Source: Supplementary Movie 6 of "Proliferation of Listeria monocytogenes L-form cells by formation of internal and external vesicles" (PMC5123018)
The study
The authors examine how a stable L-form (cell wall-deficient) derivative of Listeria monocytogenes EGDe multiplies, using live imaging, micromanipulation of single cells, an inhibitor of the division protein FtsZ, DNA quantification and photobleaching.

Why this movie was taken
In liquid culture, L-form cells are often joined by thin strands of membrane material, and this movie is a mechanical test of those strands. Cells from a 1-day-old liquid culture were drawn into a microfluidic channel and left to adhere for 2 h; unattached cells were then flushed away. The remaining cells were filmed while a peristaltic pump changed the flow rate of the medium, within a range of about 30 to 966 µl per min. The view is a single greyscale panel that looks like transmitted light (probably phase contrast), with no fluorescent marker mentioned; cells appear as dark bodies. The camera used 2 × 2 binning for a higher frame rate. The frame interval, scale, flow direction and flow rate at each frame are not given.

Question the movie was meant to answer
How do the strands between L-form cells respond mechanically when the flow rate, and so the shear stress, is changed?

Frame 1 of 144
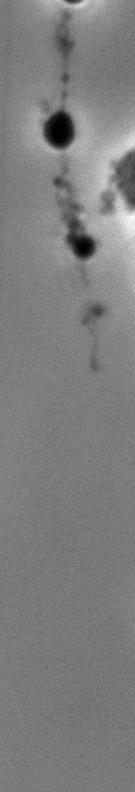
These Listeria L-forms live without a peptidoglycan wall, so only a fluid, deformable membrane encloses the cytoplasm and no rigid layer sets their shape or carries load. In other work, L-forms multiply without the usual FtsZ-driven division, through irregular membrane extrusion and vesicle formation, which can leave progeny joined by membrane. Here a chain of such cells is still connected: two rounded, phase-dark bodies, dense with cytoplasm, and a third at the field edge are linked by thin strands studded with small vesicle-like beads. The strand just beyond the larger cell is so faint that its continuity is inferred. Past the smaller cell, a delicate beaded tail ends freely, while a paler, larger body with vesicles around it sits beside the chain.

The experiment uses flow drag to pull on these links. A fluid membrane tether should lengthen under load, drawing lipid from cells or beads, and shorten when released; a brittle link would snap.

For now the chain is intact and fairly compact. The clustered, slightly zigzag beads between the two cells suggest low tension, probably slow flow. The chain's alignment and free tail hint that flow runs toward the tail, but one frame cannot establish this, nor where the chain is anchored.

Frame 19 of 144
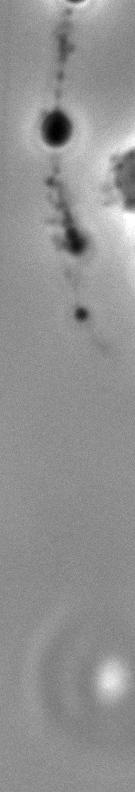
The chain is not being stretched yet. Its membrane links are slack and flexible, and the two dark cells keep nearly the same separation, so drag on them is probably still low and the connecting strands have not had to give up length. What moves is the loose membrane. The free tail swings from one side to the other and back, its larger bead changes outline and now looks compact, and the beads between the cells reshuffle without spreading apart. A small appendage on the larger cell also swings around. Such reversals fit Brownian motion plus gentle, unsteady flow better than growth. The tail bead's rounding could be real relaxation of a fluid membrane, or simply rotation or a focus change.

The medium is already flowing. Twice, what looks like one strongly defocused body crosses the field from the edge cell's side toward the free tail in about three frames, by roughly nine to eleven large-cell lengths per frame. This supports flow toward the tail. Both cells wobble slightly, so neither seems rigidly stuck to the surface, and the chain is probably held from beyond the larger cell.

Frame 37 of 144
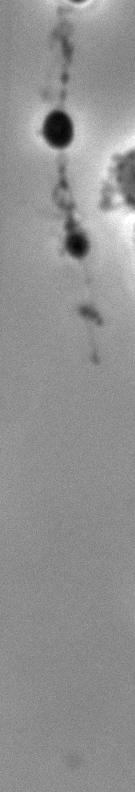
The links still carry little load: the two dark cells end at almost the same separation, and the membrane between them stays folded, with part of it opening into a small loop beside the smaller cell. That slack probably has to straighten before the fluid membrane itself is stretched. Small beads near the larger cell and the vesicles on the paler neighbour keep fluttering while still attached, showing how flexible these links are.

The smaller cell changes from pear-shaped to rounder and sharper, most likely by turning or coming into focus, though slight relaxation of its wall-less surface is possible. The tail bead is again elongated and two-lobed, so its earlier compact look was more likely an end-on view or focus change than membrane relaxation.

Faint small bodies beyond the tail can be followed from frame to frame, always farther from the cells, so flow runs toward the free tail. They drift only about half a cell length to two cell lengths per frame, much slower than the strongly defocused bodies seen before. That is what a flow that slows toward the channel wall would give, so the chain probably lies near the wall, where shear is strong but flow speed is low.

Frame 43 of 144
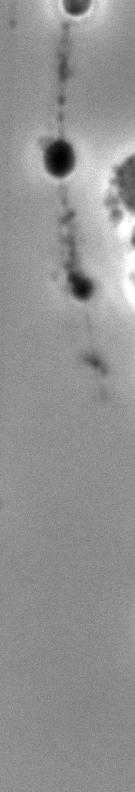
The chain is now coming under load and its links are lengthening, most likely because flow has increased. The dark cells shift toward the free tail, slowly at first and then in a larger step just before the current frame. The displacement grows from the edge cell to the larger cell to the smaller one, so both links open by roughly a tenth or slightly more. The paler neighbour moves much less, which argues against simple stage drift. This gradient supports flow toward the tail and an anchor at or beyond the edge cell.

The strand between the two cells loses its loop and its beads spread into a longer line. Much of the extension is probably slack pulled straight; lipid drawn from beads or cells may add to it, but none visibly shrinks. The free tail moves farthest, and the distance from the small cell to its bead also grows by about a tenth. That distance wandered more than the cell separation while the chain was slack, so the tail's lengthening is less certain than the link's. Neither link breaks, and the larger cell stays rounded, so the thin strands yield more readily than the cell body.

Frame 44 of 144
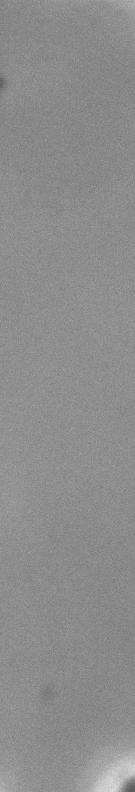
This frame does not show how the strands responded. The anchored edge cell, both dark cells, their beaded links and the free tail all vanish in a single step, and so does the paler neighbour, which had barely moved while the chain was being pulled. Three causes remain open. A sudden drop or reversal of flow could let the chain retract upstream out of view, and the neighbour could go with it if it too hangs on a tether rather than on the glass. The stage may have moved or the recording may have been cut. A surge of flow that tore everything off the surface is also possible, though nothing is seen being swept downstream.

The field is now almost empty medium with two faint small bodies and part of a dense, haloed cell at the far corner, toward the former tail side. That cell cannot be identified as a chain member. No strand is visible, but a membrane tether drawn thin enough could fall below detection, so neither breakage nor extreme stretching is established. The earlier modest lengthening under load still stands.

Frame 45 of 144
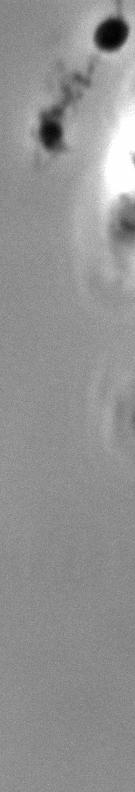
The chain is probably back in view with its membrane slack, near the upstream edge. A rounded, dense L-form and a smaller irregular one reappear where there was almost empty medium, and they resemble the earlier large and small cells in size and form, with a thin strand again leaving the larger cell toward the field edge. The cells lie about a seventh closer together than when they were last seen under load, on a line turned well away from the flow axis. Such a slack, oblique chain is what retraction after a fall in flow would leave, and an intact strand argues against a surge that tore the cells loose. A stage move or cut cannot be excluded, and the large, strongly haloed neighbours and the lack of a clear free tail leave some doubt that this is the same chain.

The beaded strand between the cells zigzags and fades near the larger one, where continuity is inferred. That crumpled path suggests stored slack and low tension, whereas the larger cell remains compact. Small vesicle-like bodies crowd the smaller cell and could be membrane reserve for later extension, but that is a guess.

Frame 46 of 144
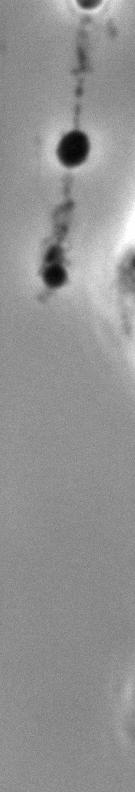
The L-forms are still linked as a chain, now drawn closer to a straight line, which fits flow drag pulling slack out of the membrane strands. The large and small cells keep their beaded link while their separation grows by roughly a tenth and the line between them swings toward the channel's long axis. Both cells move downstream, the small one farther than the large, as a chain held upstream would when flow resumes. The haloed neighbours are displaced by a different amount, so a simple shift of the view cannot explain the whole change.

A third cell is now visible at the edge, joined to the large cell by a strand that thins to separate beads near it. This supports the pair being part of a longer chain, probably the original one, though the short stub beyond the small cell does not match the earlier tail. The link to the small cell remains thick and irregular, so it probably still holds membrane in reserve. The large cell is only slightly oval, so most of the length change lies in the strands. The small cell's two-lobed form may simply be an attached vesicle turned into view.

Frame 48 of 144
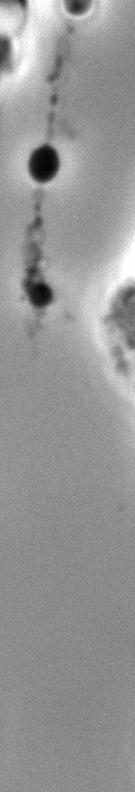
The chain is still under load, and the link nearer the presumed anchor, between the edge cell and the large cell, now gives more than the next one. It opens steadily by roughly 7%, measured to the visible rim of the edge cell, while the two dark cells separate by only about 2%. That is what serial drag predicts, since the first link must hold back everything downstream, although the two links may also differ in stiffness or slack.

The second link straightens along the chain axis and its zigzag opens out. The dense lobe on the small cell spreads into a row of beads, supporting an attached vesicle cluster rather than a second cell body. Beyond that cell, the short stub swings into line and trails farther as a faint wisp, consistent with flow in that direction.

The large cell's long axis turns toward the chain and its strand-side pole becomes slightly tapered, probably from strand pull or rotation. No link breaks. The haloed neighbour shifts even more, so absolute displacements remain unreliable.

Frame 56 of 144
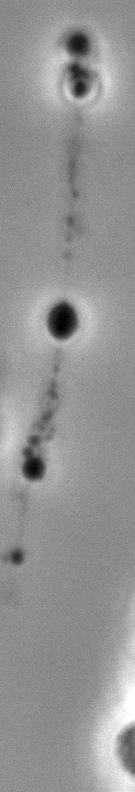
The first membrane link is lengthening greatly without breaking, while the second soon stops lengthening. The large cell moves away from the cluster nearer the presumed anchor steadily, adding nearly half to the separation. The large and small cells separate by about 15%, mostly early, then hold almost constant.

Serial drag predicts the heavier load on the first link, and its continued extension suggests more than straightening slack: membrane is probably being drawn from beads or cells, though none visibly empties. This link grows fainter and its beads spread out. Next to the large cell it nearly disappears, so continuity there is inferred from the chain staying in line. The second link keeps a vesicle cluster in reserve, so its plateau is more likely a balance with drag than a true limit. The large cell stays compact, with a tapered strand-side pole where the tether probably pulls.

The stub beyond the small cell has unfurled into a thin tail ending in a bead, initially two-lobed, making this probably the original chain after all. The former "edge cell" is a cluster of joined bodies.

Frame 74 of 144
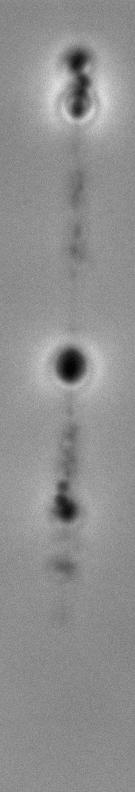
The chain passes through a full release and re-extension, so its links behave as reversible, extensible tethers. At first the strand between the anchor-side cluster and the large cell creeps out by about 5% and plateaus. Then, within one frame, the large cell goes out of view upstream and only the small cell and tail bead remain, close to the upstream edge. As the cells come back, the large and small cells lie about half as far apart as before, their strand bunched into a slack fold to one side. The pale vesicle of the anchor-side cluster then returns too, and the large cell is close to it: the first link is about 60% shorter than its stretched length, with a folded loop beside the vesicle. Both links contracting together means real release of load, most likely a drop in flow, perhaps with brief backflow.

The chain is then drawn out again, quickly at first. The first link regains its stretched length within about five frames and ends about 10% longer than at the start of the interval, while the second returns to nearly its earlier length. Excess membrane probably gathers in beads and folds on release, but lipid movement is not visible. The first link is almost invisible in places under load, though it is plainly joined when short. The large cell keeps its size and compact shape. The release itself falls between frames, so its speed remains unknown.

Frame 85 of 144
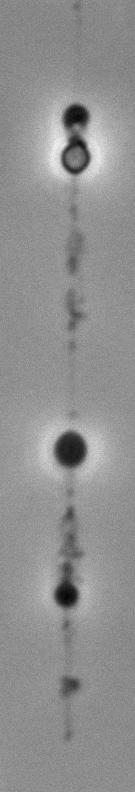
The chain is settling toward a new balance with flow drag, and its links respond unequally. The first link, from the anchor-side bodies to the large cell, lengthens by roughly 10%, quickly and then slowly, before levelling off and shortening very slightly. The second keeps almost constant length, its beads still crowded near the small cell. If drag alone set extension, the first should carry more load, but its continued yielding may also reflect a thinner or less vesicle-filled strand.

The free tail now extends too: its bead moves away from the small cell by over half their starting separation, mostly in one abrupt step, while the portion beyond the bead hardly lengthens. A fold or membrane attachment probably opened, rather than new membrane flowing smoothly.

Sharper focus resolves the anchor-side cluster as a dense cell joined to a pale, dark-rimmed vesicle, probably poor in cytoplasm. A faint strand continues beyond them, so the anchor lies farther upstream. Nothing breaks, and the large cell stays compact.

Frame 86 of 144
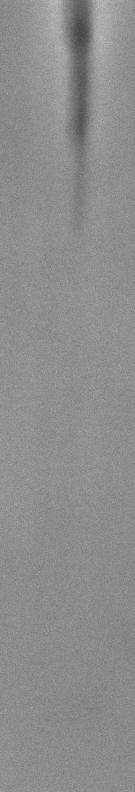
The chain is probably being released and carried upstream faster than the exposure can follow. The streak at the upstream edge should not be read as an L-form cell drawn out into a cylinder. It lies along the chain's own axis and has lost the sharp membrane rim and dense cytoplasm resolved a moment earlier. Its darker upper part and fainter thin extension are what one or more cells, perhaps with a trailing strand, would leave if they were smeared by movement during the exposure.

The anchor-side dense cell and its pale vesicle vanish from their places along with the large and small cells, and nothing is seen downstream, so being washed away fits poorly. A similar loss of the chain toward its anchor occurred earlier and was followed by return of the same cells on shortened links, so a drop in flow with retraction of the tethers, including the strand beyond the anchor-side pair, is the most likely cause; brief backflow could add to it. No fixed landmark excludes a stage move. Whether the links survive is not visible here; their earlier extension without rupture still stands.

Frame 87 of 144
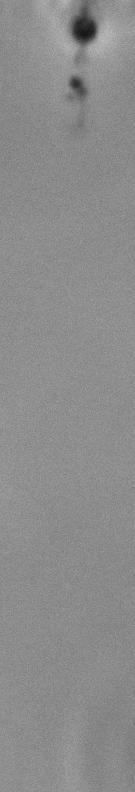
The L-form chain has survived whatever moved it, and it now hangs close to the upstream edge with its membrane gathered in. The round, dense body matches the small cell in size, being clearly smaller than the large one, and the compact lobed body downstream of it matches the tail bead, with a faint wisp of tail beyond. On that reading the large cell and the anchor-side pair are out of view upstream, and the dark strand leaving the round cell's upstream pole is the second link. The small cell's ordinary round outline supports the previous streak being motion blur rather than a cell drawn out into a cylinder.

The tail is short and slightly crooked: its bead lies about 40% nearer the small cell than before the blur. That is what release of drag would give, with membrane folding back once it is no longer pulled. The chain has moved upstream by more than twelve large-cell lengths in two frames, toward its anchor, which fits retraction after a drop in flow, possibly helped by backflow, although a stage move cannot be excluded. The lengths of the two links cannot be read in this view. Faint streaks at the downstream edge may be blurred neighbours and do not establish flow speed.

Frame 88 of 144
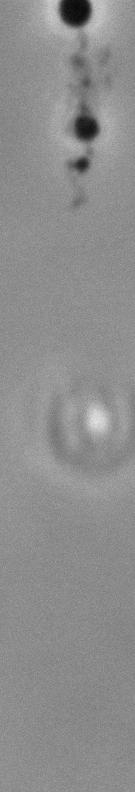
The chain looks largely relaxed, with its membrane gathered into beads and short links, most likely because flow drag has fallen. The small cell and tail bead have shifted downstream by about three large-cell lengths since the previous frame, and the large cell now enters at the upstream edge behind them, partly cut off. The strand between the two dark cells is therefore the second link. It is roughly a sixth shorter than when last seen stretched, and its beads lie in a crooked row with some well off the axis, as expected when tension no longer holds them in line. The tail is shorter still: its bead lies less than half as far from the small cell as it did under load.

This strengthens the case for real release of load rather than a change of view, because both segments contract by different amounts. Tension in the fluid membrane would retract the tethers and store the excess as beads and folds. The downstream shift suggests that some flow is pushing the chain again. The first link and anchor-side pair remain out of view, so their recoil cannot be measured.

A new out-of-focus body, probably another cell, shows unsmeared rings, compatible with slow flow or adhesion to another surface.

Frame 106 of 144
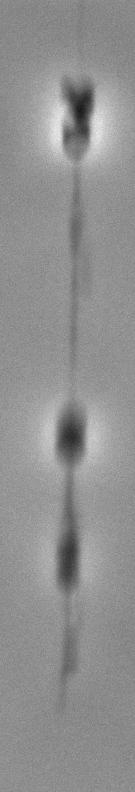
The chain wavers, is re-extended by drag, and then probably begins to recoil, so its strands again behave as reversible membrane tethers. First it slips back upstream for one frame, leaving only the small cell and tail bead in view, so the load had not yet settled; brief backflow is possible. Then the large cell returns, with the second link folded to one side.

Once the pale vesicle and its dense partner are back in view, the first link lengthens by about a third, fast and then slowly, and steps up to over two-fifths just before the end. The second gains about a third early, then plateaus. The anchor-side pair creeps downstream at a slowing rate, so the strand beyond it probably yields too. Beads on the first link spread into a spaced row as slack is drawn out, and the folded tail opens, while the cell bodies change little.

Now every body is smeared along the flow axis and displaced upstream, increasingly from anchor-side pair to small cell. That gradient favours tension-driven retraction after a drop in flow over a uniform stage move, though smearing makes it tentative. The links still look continuous.

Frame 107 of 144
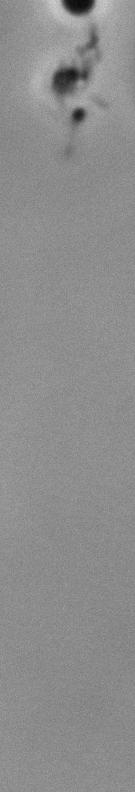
The chain has gone slack, as if flow drag dropped and tension pulled its membrane strands back. By order and form, the dense body at the upstream edge is probably the large cell, the lobed one the small cell, and the compact dot the tail bead. On that reading, the second link is more than a third shorter and no longer straight: it zigzags into beads lying off the axis. The tail has shortened by more than half, with its bead drawn up close to the small cell.

The sharp, round bead suggests that the previous elongated bodies were mostly motion blur, and the slack links strengthen the case for recoil. The excess membrane probably gathers into beads and folds, although lipid flow itself is not visible. The large cell has moved upstream past where the anchor-side pair lay, so that pair must have gone upstream as well, which requires the strand beyond it to shorten unless the view moved. So large a jump in one frame may also include backflow or a gap in recording, and the recoil's speed therefore remains unknown. The visible links still appear joined.

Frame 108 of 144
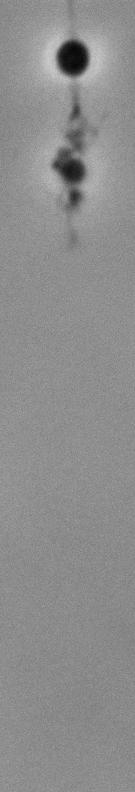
The chain is probably taking up load again, with the slack second link straightening after its recoil. The large and small cells separate by roughly a third, and their zigzag strand swings into line as a row of beads. A few beads and a side wisp still lie off the axis, so some membrane remains folded in reserve and tension is probably only partial.

The large cell is back in view, round and unchanged in size, with a thin, straight strand leaving its upstream pole. This supports the first link having survived, although its far end is out of view. All bodies shift downstream, the small cell further than the large one. Renewed drag would do this, but a stage move may add to it.

The tail does not lengthen: its bead sits slightly closer to the small cell, perhaps through rotation, since the tail carries only its own drag. The small cell's compact body and clustered side vesicles are clearer, probably from turning and better focus rather than newly formed membrane.

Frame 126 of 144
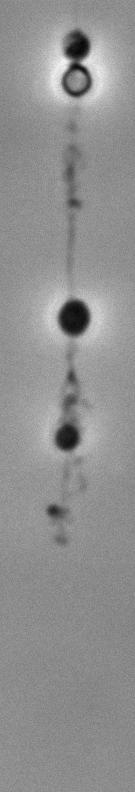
The chain completes a stretch-and-recoil cycle with all its main members in view, the clearest evidence yet that the strands are reversible, elastic membrane tethers. As the anchor-side pair returns, the first link still carries a fold beside the pale vesicle, which drag pulls straight. From there the first link is drawn out by about 60%, quickly and then slowly, and the second by nearly 30%, while the folded tail abruptly opens. Then, probably as flow falls, everything retracts, fastest at first: the first link loses about a quarter of its peak length, more than half of that within three frames, and the second link and tail lose about a sixth each. Upstream displacement grows from anchor-side pair to tail bead, which a uniform stage move cannot produce. The pair's own retreat suggests that the strand beyond it shortens too.

Near the large cell, the first link darkens as it shortens, as a thickening tether would. Off-axis beads and folds probably store some excess membrane. The pale vesicle's strand-side pole is slightly pointed under load and later rounds, so tension locally deforms its membrane, while the large cell becomes only slightly oval. No link breaks, and recoil leaves the chain still partly extended.

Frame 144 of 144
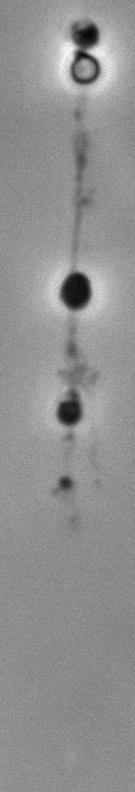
The chain finishes its recoil and settles into a low-tension state, its links still joined. Over the first half of the interval, the retraction slows: the first and second links each shorten by about 6%, and every body creeps upstream. The first link then bows sideways near its shortest length, showing that drag barely holds it taut. Afterwards the bow straightens and the second link and tail regain roughly their starting lengths, while the first stays short. Probably flow picked up slightly, or folds near the small cell loosened; a uniform rise in load should also have lengthened the first link, so local rearrangement is plausible.

Side beads on the first link swing out while staying near it, and the vesicle cluster beside the small cell spreads and reshuffles, consistent with membrane stored off the load-bearing path. The large cell remains just as slightly oval, so that shape need not report strand tension. Across the movie, the strands behave as extensible, retractable tethers, and no rupture is seen, although view jumps leave gaps.

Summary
Listeria L-forms have no peptidoglycan wall, so the links in this chain are probably fluid membrane, able to lengthen under drag and retract under their own tension. Times are frame numbers, because no interval is given. In frames 1–37 the chain lies slack in flow that already runs toward its free tail, as drifting bodies show. By frame 43 both visible links and the tail lengthen by about a tenth. The chain is lost at frame 44 and reappears slack at 45, and in frames 46–56 the first link, on the anchor side of the large cell, lengthens by nearly half. At frames 65–68 load is released: the first link falls to about 40% of its stretched length and the second to half, and both re-extend by frame 74. A plateau near frame 85 is followed by another release at 86–90, re-extension to 105, and a third release at 106–107, which leaves the second link crumpled. Frames 108–126 show a slower stretch and recoil in full view, and by frame 144 the chain settles at low tension. The large dense cell barely deforms, and no rupture is seen.

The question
The movie answers partly. The strands lengthen, probably when shear rises, and shorten when it falls, repeatedly and without visible breakage, so they behave as flexible, extensible, retractable tethers. Frames 108–126 show this best: the first link extends by about 60%, then loses a quarter of its peak length, mostly within three frames, while upstream displacement increases from the anchor-side pair to the tail. Flow rate is not shown, so I infer load from the cells themselves; stiffness and force cannot be calculated. The sudden releases at 44, 65, 86 and 107 carry the chain partly or wholly out of view between frames. Backflow, a stage move or a gap in recording may add to them, so they are weaker evidence for elasticity and give no recoil speed.

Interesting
First, the final state is unequal, but earlier recovery was complete. At frame 144 the second link is near its frame 1 length, whereas the first is clearly longer. Yet at frame 67, after strong stretching, the first link was shorter than in frame 1, so residual drag explains the end state better than permanent creep. Confidence is moderate, because folds hide some length and backflow may have pushed the cells together. Repeated steps to zero flow with fixed landmarks would test it.

Second, beads and off-axis vesicles line up under load and bunch on release. They may store membrane, or merely be folded aside; no bead visibly empties, so confidence is low. A membrane dye, with bead intensity followed during stretch, would distinguish these.

Third, a pale, dark-rimmed vesicle is joined to a dense anchor-side cell, and its strand-side pole sharpens slightly under load. It may hold little cytoplasm and have a softer surface than the dense cells. I am fairly sure of the contrast and less sure of its cause. Cytoplasmic GFP, a DNA stain and micropipette aspiration would test content and stiffness.

